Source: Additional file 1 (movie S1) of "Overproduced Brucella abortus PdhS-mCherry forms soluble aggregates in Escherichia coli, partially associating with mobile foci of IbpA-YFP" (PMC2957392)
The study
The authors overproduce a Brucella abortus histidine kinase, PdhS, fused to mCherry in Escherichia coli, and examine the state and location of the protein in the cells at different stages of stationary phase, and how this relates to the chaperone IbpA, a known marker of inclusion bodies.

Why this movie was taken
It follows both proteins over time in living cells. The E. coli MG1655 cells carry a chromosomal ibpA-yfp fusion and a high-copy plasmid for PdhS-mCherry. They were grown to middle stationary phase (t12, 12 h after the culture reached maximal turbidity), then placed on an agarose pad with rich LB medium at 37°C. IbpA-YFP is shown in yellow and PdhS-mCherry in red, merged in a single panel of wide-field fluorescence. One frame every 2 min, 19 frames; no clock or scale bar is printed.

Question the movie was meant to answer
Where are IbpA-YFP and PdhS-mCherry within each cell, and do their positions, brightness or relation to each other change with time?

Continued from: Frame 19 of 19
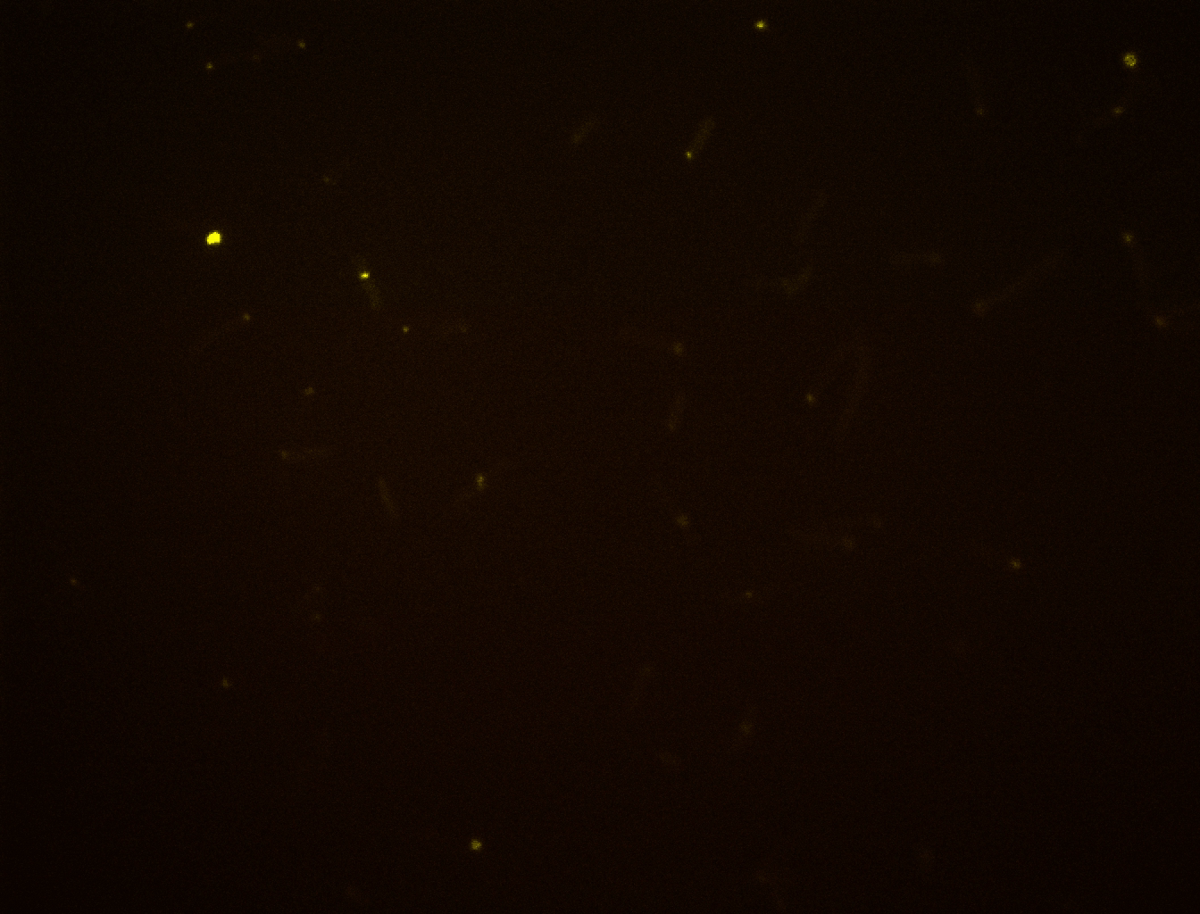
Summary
These E. coli cells leave stationary phase carrying overproduced PdhS-mCherry and IbpA-YFP foci, which probably mark misfolded protein. At 0 min most visible cells hold a compact IbpA focus, usually at or near a pole, and several hold a second one; PdhS is faint, focal or cell-filling depending on the cell. Small IbpA particles move along the cell within a 2 min interval. In one cell, a polar IbpA focus reaches the mid-cell PdhS assembly by 2 to 4 min and is still there at 24 min. In at least four other cells, IbpA away from PdhS loses more than four fifths of its signal by 12 min while IbpA at a PdhS assembly grows about two- to sixfold, so the chaperone is gradually redistributed. In another, IbpA largely leaves one PdhS-bearing pole by 16 to 18 min while the opposite pole gains it. Most large IbpA foci stay at their poles, probably because bulky aggregates diffuse slowly and the crowded nucleoid hinders them.

Diffuse PdhS signal rises in most cells, typically about fivefold by 12 min, stays high to about 16 min, then falls, steeply by 24 min. It almost vanishes at 26 min and is gone by 28 min. IbpA foci fade more slowly from about 22 min, mostly in place. Bleaching or changed detection explains these losses better than dissolution, but the cause is not shown. No cell visibly divides within 36 min.

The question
The movie answers partly. IbpA-YFP forms mostly polar foci, whereas PdhS-mCherry is diffuse, focal at mid-cell or poles, or both. The two proteins associate only in part: they are separate in several cells at 0 min, overlap in more cells by 12 min (frame 7), and at 24 min (frame 13) PdhS surrounds or flanks IbpA in some cells, while other PdhS assemblies hold little IbpA. IbpA therefore changes position relative to PdhS in two ways: foci move, and one focus shrinks as another grows. Brightness changes cannot be read simply as protein amounts because of saturation, focal drift and probable bleaching, but opposite changes at two ends of the same cell are hard to explain that way. After 26 min (frame 14) the relation between the proteins cannot be followed, so whether PdhS assemblies dissolve stays open.

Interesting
1. IbpA at one site often shrinks over 6 to 12 min while IbpA at a PdhS assembly grows. Subunit exchange, or small particles coarsening into larger ones, could explain this; one cell without a visible PdhS focus does the same, so PdhS may not be required. The related chaperone IbpB binds substrates reversibly in living cells (PMC7530376). IbpA also occupies only part of some PdhS assemblies, perhaps because PdhS there is largely folded. Sure of the redistribution, unsure of its cause. Photobleaching or photoconverting one IbpA focus, with empty-plasmid controls, faster imaging and solubility fractionation, would test it.

2. Diffuse PdhS-mCherry rises over 12 min in most cells while PdhS foci persist. Delayed mCherry maturation as oxygen returns could explain this, as could new synthesis or partial release. In other E. coli strains mCherry matures over about 60 to 80 min (PMC3796512), so an immature pool could still be lighting up here. Sure of the rise in signal, unsure of its source. Compare pads with and without chloramphenicol, under controlled oxygen, and track photoconverted PdhS.

3. Some cells carry large IbpA foci with little visible PdhS, and one bears an exceptionally bright IbpA mass. Aggregates inherited or formed during starvation may be independent of PdhS, and could delay regrowth; in other work, delayed regrowth after long starvation was correlated with dissolution of polar foci (PMC8858994). Fairly sure of the variation; the link to regrowth is a guess. Image empty-plasmid controls, then follow time to first division with minimal light exposure.

